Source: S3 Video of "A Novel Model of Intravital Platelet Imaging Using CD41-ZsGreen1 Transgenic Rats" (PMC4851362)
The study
The authors made transgenic rats that express the green fluorescent protein ZsGreen1 under the rat CD41 promoter, so that megakaryocytes and platelets are labelled. They image platelets in living, anaesthetised rats after arterial injury, with or without the antiplatelet drug prasugrel.

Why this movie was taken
It is the example from a prasugrel-treated male rat (3 mg/kg by mouth, 2 h before injury); a separate movie shows a vehicle-treated rat. The left saphenous artery was exposed and a 1 × 1 mm filter paper soaked in 10% FeCl3 was applied for 3 min to injure it. Green is ZsGreen1 fluorescence from platelets; the vessel wall and other blood cells carry no added label. Single panel, spinning-disk confocal, 20X objective, focused at the widest part of the vessel, one image stated every 1 s for about 25 min. The printed clock starts at 0:00:00; actual time after FeCl3 application is clock time + 5 min. Scale bar 100 µm.

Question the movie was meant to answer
In a prasugrel-treated rat, does platelet fluorescence in the injured artery change over time, and if so when, where and how much?

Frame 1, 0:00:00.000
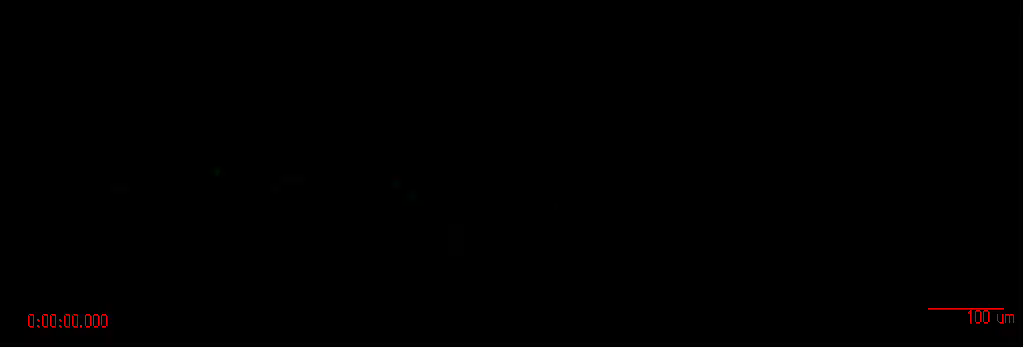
The saphenous artery normally keeps its platelets in circulation because intact endothelium hides collagen and releases nitric oxide and prostacyclin. FeCl3 is known to damage that lining and to alter blood cells and plasma proteins at the surface. Platelets can then tether through GPIb to von Willebrand factor and bind collagen through GPVI. Activated platelets release ADP and thromboxane, thrombin adds to the drive, and integrin αIIbβ3 (CD41 is its αIIb subunit) binds fibrinogen to link platelets into a thrombus. Prasugrel's active metabolite irreversibly blocks the ADP receptor P2Y12, so it should weaken recruitment and stability of the aggregate more than first adhesion. The movie tests whether platelets still build up when this amplification is lost.

About 5 min after FeCl3 application, the artery holds no detectable large platelet mass in this plane. ZsGreen1 is almost absent except for a few very faint specks, loosely strung in a line that curves at one end. These are probably single platelets or tiny clusters held at the injured wall, though the unlabelled wall cannot be seen to confirm this. Darkness does not mean an absence of platelets or flow: fast, dispersed platelets would leave little signal. One frame also cannot show whether the specks are attached, or credit the drug.

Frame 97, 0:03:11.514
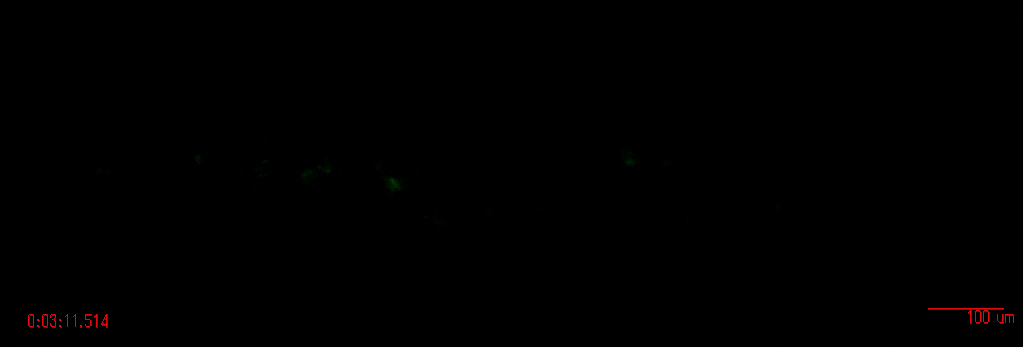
The injured artery is now holding platelets in small clusters, but at least one of them does not last. Several of the first specks stay in nearly the same place for three minutes, creeping only about 20-25 µm, far more slowly than blood would carry them, so they are probably attached, which settles the earlier doubt for these.

ZsGreen1 rises at two neighbouring sites within about the first minute. The larger, diffuse patch, a few tens of micrometres across, peaks near 1:35 and is almost gone by 2:07, while its compact neighbour dims, then partly recovers. Over the same half minute another cluster brightens farther along the vessel, where faint specks already sat, so local growth is more likely than a lodged fragment. It peaks near 2:45 and has lost about half its signal by 3:11.

Adhesion and early recruitment thus continue despite prasugrel. Without P2Y12 signalling, αIIbβ3 activation is known to be poorly sustained, so shear probably stripped the loose patch away, though it may have left the focal plane. In the companion vehicle-treated rat, platelets have by now packed deposits up to about 230 µm long, so accumulation is far smaller here. That fits the drug, but one animal each cannot prove it.

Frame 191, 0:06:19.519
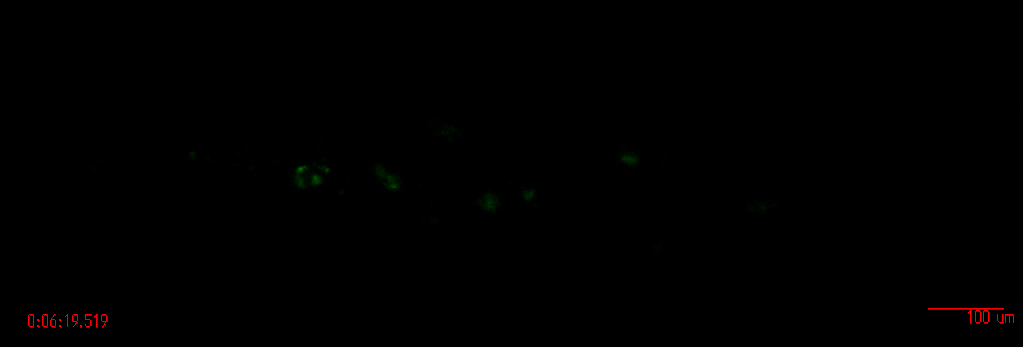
The injured artery keeps recruiting platelets, now at more sites, but in separate clusters that rise and fall instead of merging into one thrombus. A faint site beside the compact cluster is dim at 3:43, then brightens sharply by 4:15 as an arc around a dark centre. It peaks near 4:20, loses roughly two-thirds of its ZsGreen1 by 5:00 and opens into a C. It then refills to a ring, roughly 30–45 µm across, and by 6:19 has separated into several dense spots. The platelets are probably coating something unlabelled, perhaps FeCl3-altered red cells and protein, since this injury is reported to involve red-cell haemolysis (PMC4116643); a side-branch opening is another possibility.

The compact neighbour lengthens in place. Farther along, one cluster appears by 4:47 and has faded by 5:47, another peaks near 5:47 then dims, a third appears by 6:19, and an older cluster dims then recovers. Such turnover fits adhesion and local activation continuing while P2Y12 blockade leaves platelet–platelet bonds weak, though focus shifts could mimic some of it and the drug's role remains unproven here.

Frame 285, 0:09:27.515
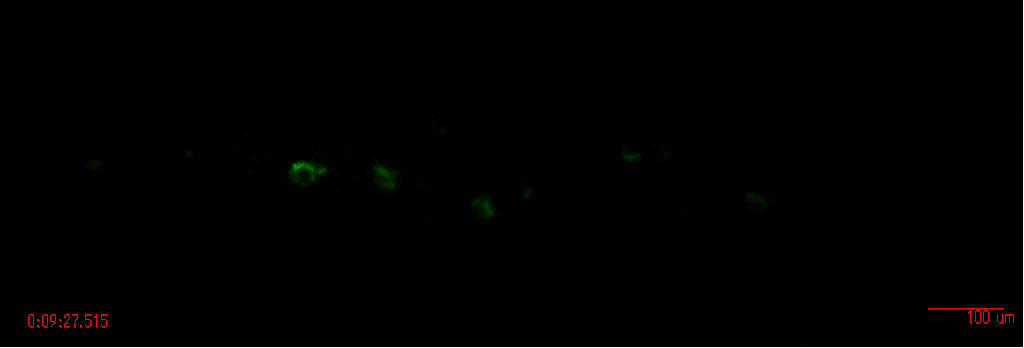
The injured artery has settled into a turnover state, in which platelets keep joining the same few anchored sites without building an occlusive mass. The ring closes again by 6:51 and, despite dimming near 8:00, keeps its dark centre through 9:27, so the earlier separation into spots was a passing rearrangement. The most distant cluster also forms a ring near 7:07. Two hollows favour platelets around stable unlabelled cores.

The elongated neighbour shrinks by 6:51 and is larger and brighter again by 9:27. Farther along, one cluster swells to about 40 µm by 6:45, then contracts but persists. At the opposite end an outlying cluster flares near 8:08 and is almost gone by 8:30. Another, just beyond the elongated neighbour, appears at 8:52 and vanishes within seconds after 9:00.

Surviving bases with changing outer mass fit firm attachment beneath loosely bound platelets; in mice, P2Y12 blockers gave smaller thrombi that shed several times more emboli (PMC2853564). Turnover alone is not the drug's signature, since the vehicle-treated artery also holds one small hollow cluster that waxes and wanes. There, however, it sits between masses already hundreds of micrometres long. Small focus shifts could contribute.

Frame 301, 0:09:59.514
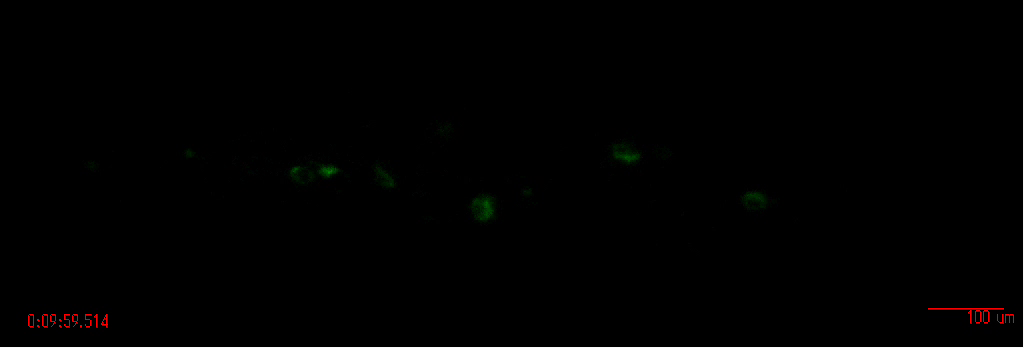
The platelets are redistributing between anchored sites, with no large net build-up. The ring loses most of its thick, bright rim, mainly between 9:35 and 9:51, leaving a faint outline in the same place. Over the same half minute, the small spur on its flank strengthens into a compact cluster and shifts about 10 µm away. That is far slower than blood flow, so it is probably still tethered. Rim platelets may be sliding onto it, or it may be recruiting its own while the rim sheds; the frames cannot separate these.

The elongated neighbour thins, while three clusters farther along roughly double or more in ZsGreen1. Neighbouring sites changing oppositely argues against a uniform focus shift and fits local gain and loss of weakly bonded platelets, compatible with loss of P2Y12 but not specific to it. The most distant of the three again curves around a darker centre, as it did near 7:07. A lasting second hollow weakens the side-branch idea and favours platelets coating unlabelled material, though uneven packing could look similar.

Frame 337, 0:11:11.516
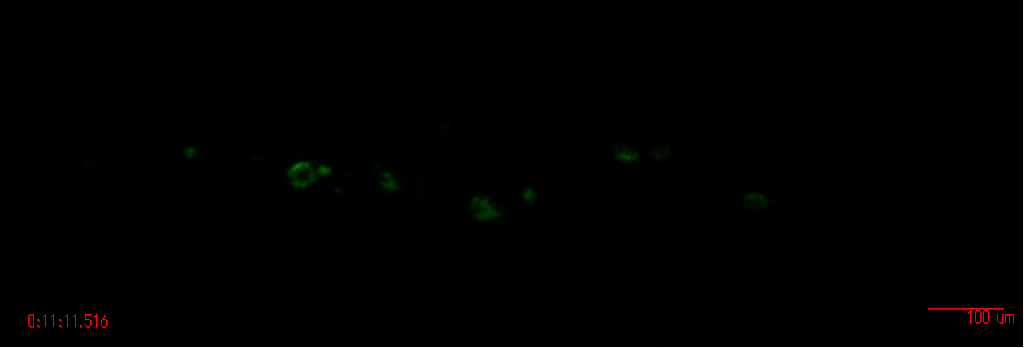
The injured artery rebuilds the ring on its old footprint, so the material beneath it still captures platelets after its coat has thinned. ZsGreen1 returns around the same dark centre from 10:11, concentrates on one edge by 10:59, then spreads more evenly around the rim by 11:11. The spur weakens early and ends closer to the ring, so some platelets may have moved back. The rim keeps gaining after the spur's main loss, however, which makes fresh recruitment from blood likely too.

Beyond the elongated neighbour, platelets return to the site that briefly lit up at 8:52-9:00: a cluster about 20 µm across appears by 10:23, peaks near 10:35 and is almost gone by 10:59. A short-lived coat on a lasting foothold is probable, though the mass could also be moving through the focal plane. Farther along, two established clusters lose ZsGreen1 while smaller ones beside the large cluster and one of the dimming pair gain it. The previous increase there was therefore partly temporary. Collagen or thrombin could sustain this renewal while P2Y12 blockade limits stability, but the drug's contribution remains inferred.

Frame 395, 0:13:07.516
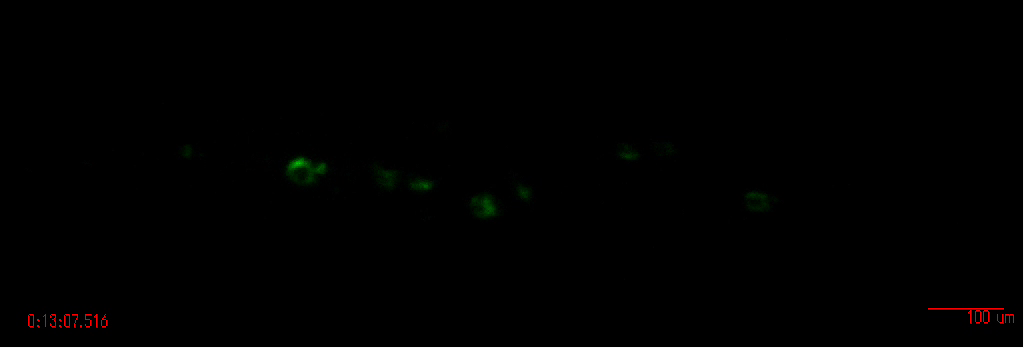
The injured artery keeps reusing the same adhesive sites, and its platelets still form no continuous thrombus. Beyond the elongated neighbour, where a cluster faded by 10:59, platelets reappear by 11:51. At 12:19-12:31 the elongated neighbour broadens and faint signal briefly fills the gap between the two, so they touch loosely before parting. The recurrent cluster drops to about a quarter of its peak by 12:39 and is bright again at 13:07. This recurrence suggests a sticky base, perhaps exposed collagen or residual fibrin, although movement through the focal plane would look similar.

The ring and its spur change oppositely at first: the rim thins by 11:31 while the spur strengthens. By 12:07 both are bright together, so simple transfer cannot explain everything. By 13:07 the rim has regained platelets mainly along one edge and the spur has weakened. Shedding, fresh capture or tilting of a tethered mass could all contribute.

The most distant cluster keeps its dark centre, supporting an unlabelled core. Lasting anchors with an unstable coat fit P2Y12 blockade, but do not prove it.

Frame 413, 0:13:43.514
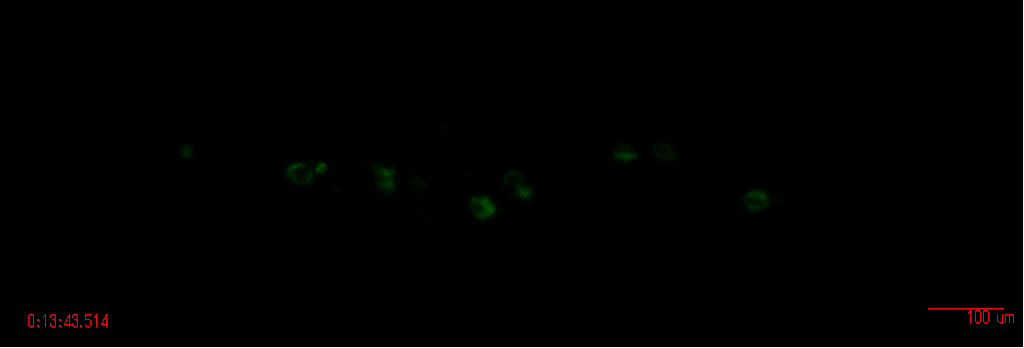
Platelets are lost and recruited at different speeds along the injured artery. The recurrent cluster beyond the elongated neighbour holds its ZsGreen1 until 13:19, then falls to a trace by 13:27. This further abrupt loss at the site, after those near 9:00 and 10:55 and the partial one near 12:39, fits a loosely bonded mass breaking away together from a lasting base, though leaving the focal plane could look as abrupt. The elongated neighbour instead gains platelets steadily through 13:43, more like continued capture than arrival of that one fragment.

The ring's thick edge thins progressively to a faint outline while its spur stays compact, so the rim can shed without the spur visibly gaining. Farther along, a hollow shell about 25 µm across emerges beside a small cluster from about 13:31, and one of the distant pair also resolves into a ring. Repeated shells favour platelets coating discrete unlabelled cores, perhaps altered red cells and protein, and further weaken the side-branch idea. With distal sites gaining as well, this is turnover rather than general clearance; P2Y12 blockade remains a plausible cause.

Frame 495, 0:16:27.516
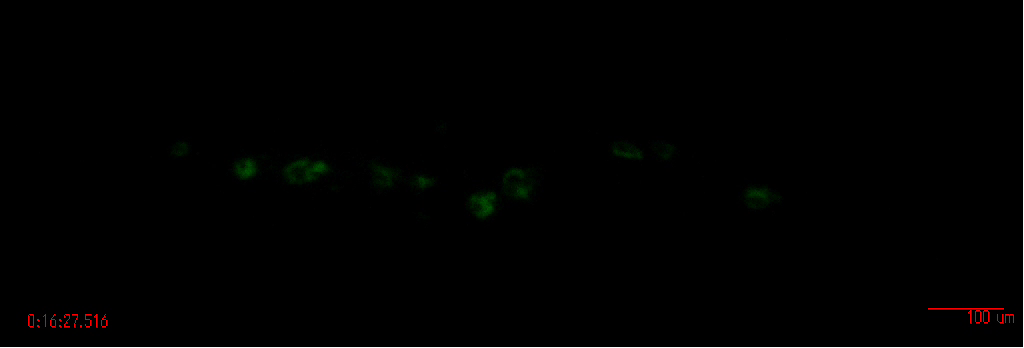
The injured artery can still recruit platelets more than 20 min after FeCl3 was applied. Between the ring and the outermost cluster, a site that held only a faint speck by 14:39 and 15:35 gains ZsGreen1 at 15:59 and reaches about 25-30 µm across by 16:27. This graded growth in place fits local activation on a small adhesive foothold, perhaps exposed collagen or thrombin, better than a large fragment lodging, though a mass rising into focus could look similar.

The ring gains a dense lump on its rim at 14:39 while its spur stays bright, so platelets probably came from the blood. By 15:03 the whole rim is thick; by 15:35 it has thinned, then partly refills as the new site grows. Farther along, the shell becomes a fuller ring, and the recurrent cluster returns by 14:39 as a small mass that lasts. The elongated neighbour ends weaker. The most distant cluster instead cycles, dimming by 14:20 and 15:40 and recovering after each, while the inner member of the distant pair peaks near 15:40. Adhesion persists, while the unstable outer coat fits P2Y12 blockade without proving it.

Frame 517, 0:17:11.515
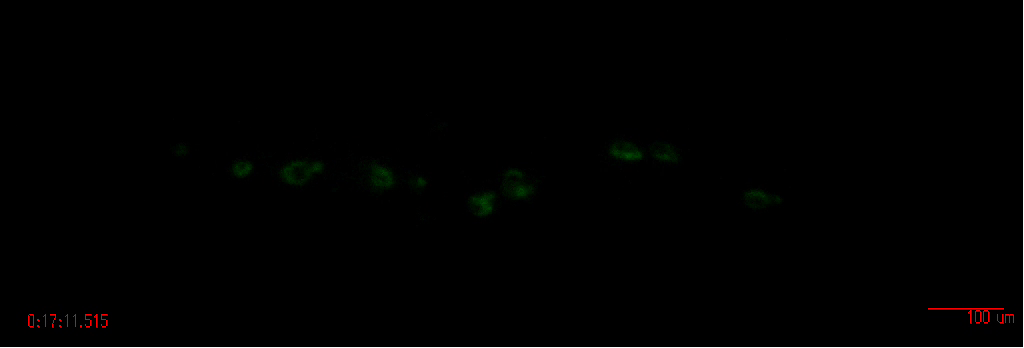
The injured artery reaches a peak of platelet coverage and then gives back about a third of it within half a minute. The site between the ring and the outermost cluster packs into a dense mass by 16:35 and holds most of its ZsGreen1 until 16:55. It then falls quickly by 17:03 to a smaller remnant with a dim centre. Its foothold therefore outlasts its outer coat, which fits weak platelet–platelet bonds giving way to shear.

The ring gains alongside it, rising by about half to 16:45, then its rim and spur both thin from about 16:50 to 17:11 around the same dark centre. Meanwhile the elongated neighbour roughly doubles until about 17:03, and the distant pair strengthens from about 16:45. The shell closer in gains until about 16:52, then loses part of its rim, leaving platelets mostly along one edge, and the most distant cluster weakens.

These opposite changes argue against uniform bleaching or defocus, though a tilting plane could contribute. Local adhesion still works; poor retention agrees with P2Y12 blockade but does not prove it.

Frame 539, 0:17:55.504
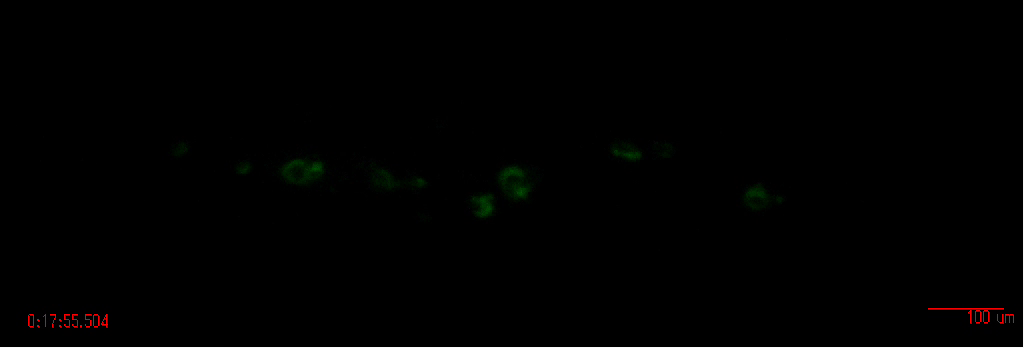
The injured artery is again trading platelets between sites: some lose their coat while others rebuild. The remnant of the newest deposit keeps shrinking, fastest before 17:27, and ends as a small faint cluster, so its anchored base erodes too. The elongated neighbour thins steadily to a faint patch, and the distant pair gives back its recent gain, its outer member almost vanishing.

Between these losing sites, the ring thickens around its dark centre by 17:27 and stays dense until about 17:47. Its rim then dims slightly as the spur brightens, perhaps by local sliding or fresh capture. The shell closer in refills from one edge into a broad arc, and the most distant cluster brightens to about 17:47 before partly fading.

Regrowth on these hollow footprints suggests the cores keep their adhesive or thrombin-generating surface more than 22 min after FeCl3 application. Platelets shed nearby could reseed them, but no fragment is seen travelling, and plane tilt could contribute. Recruitment without retention still fits P2Y12 blockade, unproven here.

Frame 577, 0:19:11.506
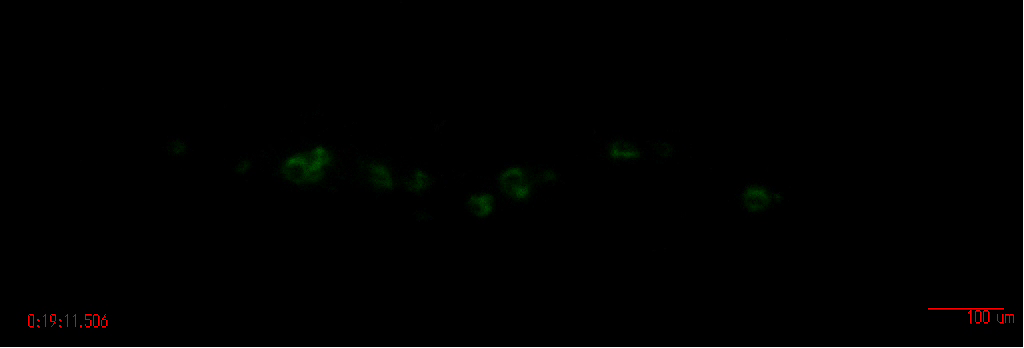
The injured artery goes through another loss and recapture of platelets, ending with more on the ring than before, about 24 min after FeCl3 application. The ring and the most distant cluster fade to a low near 18:20, and the shell follows by about 18:40. The first two refill from about 18:35 and the shell from about 18:55, all around the same dark centres, so their unlabelled cores probably remain adhesive. Total ZsGreen1 nearly doubles from low to end. The ring gains most: its rim thickens and the former spur grows into a broad, irregular lobe that pushes outward and begins to enclose a dim centre of its own. Rim and spur rise together here, which favours fresh capture from blood over transfer between them.

The elongated neighbour and the recurrent cluster also expand late, and a faint new site appears beside the shell by 18:59.

Similar timing at separated sites suggests a shared influence, perhaps changing flow or focus. Yet the compact cluster next to the shell stays bright through 18:47 and weakens as the shell recovers, while the newest deposit's remnant keeps fading, so local turnover also contributes. Renewed adhesion without merging is compatible with P2Y12 blockade, but cannot establish it.

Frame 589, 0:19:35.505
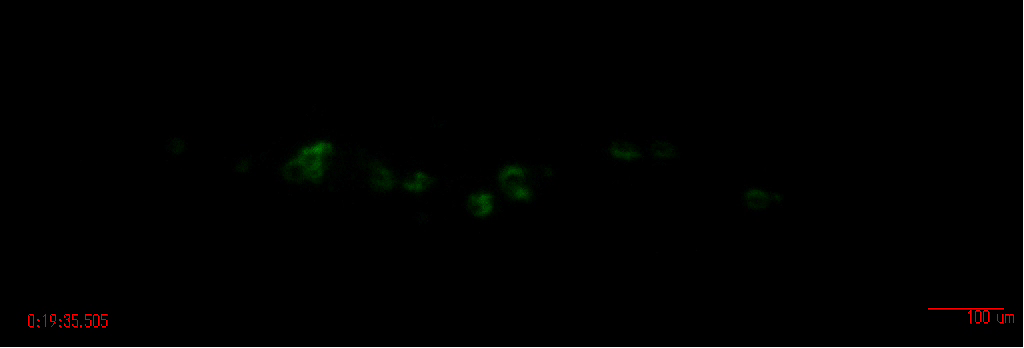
The injured artery's platelets redistribute within their anchored clusters while the total still creeps up by roughly a tenth, to its highest so far. On the ring, ZsGreen1 thins along the rim opposite the former spur and concentrates in the outward lobe, brightest at its far edge by 19:35. The original dark centre persists inside a dimmer rim, and the lobe curves around a second, shallower one. The lobe may therefore be a neighbouring shell on its own core, capturing platelets as the old rim sheds; sliding along a deformable mass or tilting could look similar.

The elongated neighbour changes little, while the recurrent cluster next to it strengthens from about 19:15 and broadens toward it. No fragment is seen crossing, so independent capture is as likely as transfer. The shell opens into an arc with a dense lump yet gains overall, and the compact cluster beside it recovers. The most distant ring holds until about 19:27, then dims, as the outer member of the distant pair gains.

These opposite changes weaken the shared flow or focus influence suggested earlier. Mobile, weakly retained platelets remain consistent with P2Y12 blockade, without proving it.

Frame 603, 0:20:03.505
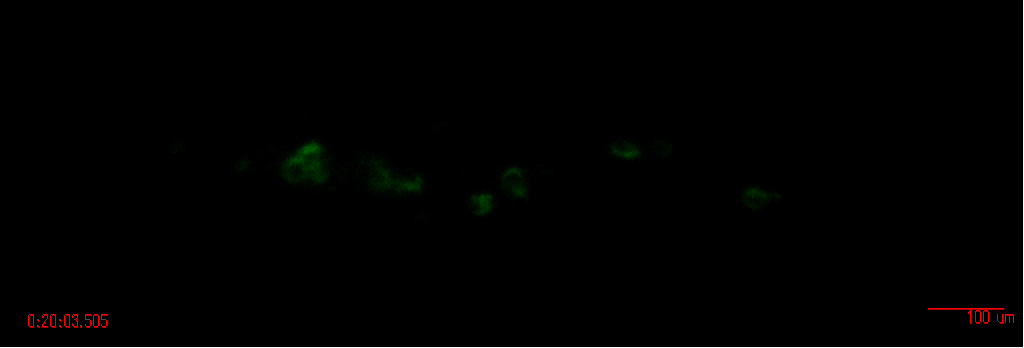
The injured artery loses platelets from several clusters, while two neighbouring deposits join in this plane, more closely than in their brief touch near 12:19. The recurrent cluster draws in its far end and extends toward the elongated neighbour, which broadens as it regains some ZsGreen1. By 19:59 a faint bridge links them, and it persists at 20:03. Platelets captured in the gap, or a tethered mass sliding across, could do this. αIIbβ3 bonds can therefore probably still form, although contact in one optical plane does not prove a stable thrombus.

The ring's outward lobe keeps its bright edge until 19:51, then recedes by roughly 10 µm and dims by 19:59. The rim around the original dark centre, which never closed, brightens again over the same seconds, so ring and lobe together lose only about a tenth. Platelets shifting back, shedding with fresh capture, or tilting could explain that. The shell thins to a faint ring and the compact cluster beside it shrinks, with no visible transfer between them.

The most distant cluster dims, then partly recovers, and the inner member of the distant pair holds, so loss is not uniform. Weak retention still fits P2Y12 blockade, unproven here.

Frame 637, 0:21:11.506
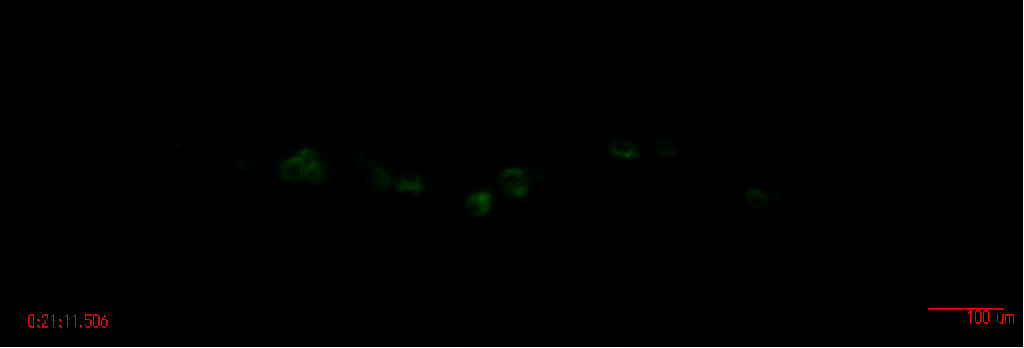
The artery's platelets again shift their balance between anchored sites, and the junction formed at 20:03 does not mature. The elongated neighbour gains ZsGreen1 until about 20:23, but the bridge to the recurrent cluster thins. The two masses are close again at 20:39, then clearly separate by 20:47 as the neighbour fades and the recurrent cluster remains. Their contact was therefore probably a loose, brief overlap, or even just two masses passing through one plane, and not a consolidated thrombus.

The ring's lobe loses its bright edge and draws in by 20:23. The rim then spreads wider around the dark centre to about 20:39, and the whole mass is smaller and dimmer by 21:11, which suggests rearrangement followed by net loss.

Meanwhile the compact cluster rounds up and brightens from about 20:47, and the shell beside it refills its rim, while the most distant cluster fades after 20:23. Capture at two adjacent sites amid loss elsewhere, about 26 min after FeCl3, shows that local adhesion is not exhausted. Poor consolidation fits P2Y12 blockade, though tilt could contribute.

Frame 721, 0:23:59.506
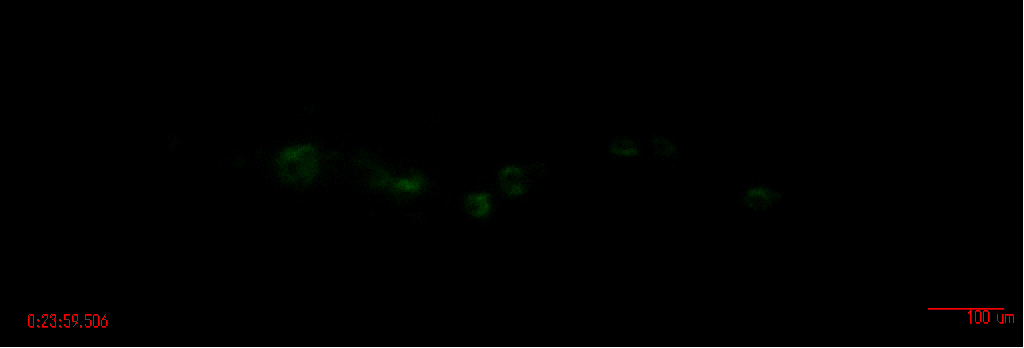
The injured artery is still in turnover about 29 min after FeCl3 application: its platelets occupy the same few sites, without spreading along the vessel into one thrombus. The elongated neighbour and the recurrent cluster touch again by 21:39, separate by 22:35 as both weaken, and rejoin by 23:31-23:59 as the recurrent cluster brightens. Repeated contact, as at 12:19 and 20:03, suggests these masses sit on adjoining footholds and meet whenever their loose coats expand, though tilt could also bring them together.

The ring's irregular lobe is drawn in. By 22:35 platelets pack its side of the mass and obscure the lobe's own shallow centre, while the original dark centre stays open. By 23:59 a rounder rim surrounds a dimmer interior, suggesting rearrangement around a lasting core. The shell and compact cluster dim, strengthen together at 22:35, and the shell thins again. The most distant cluster gains ZsGreen1 by 22:07, fades by 23:03, then recovers slightly.

These staggered cycles fit continued capture with weak platelet–platelet bonding. In the vehicle-treated rat at this time, two masses each about half a millimetre long persist, so the gap in accumulation is large. That supports prasugrel limiting growth, though from one animal each.

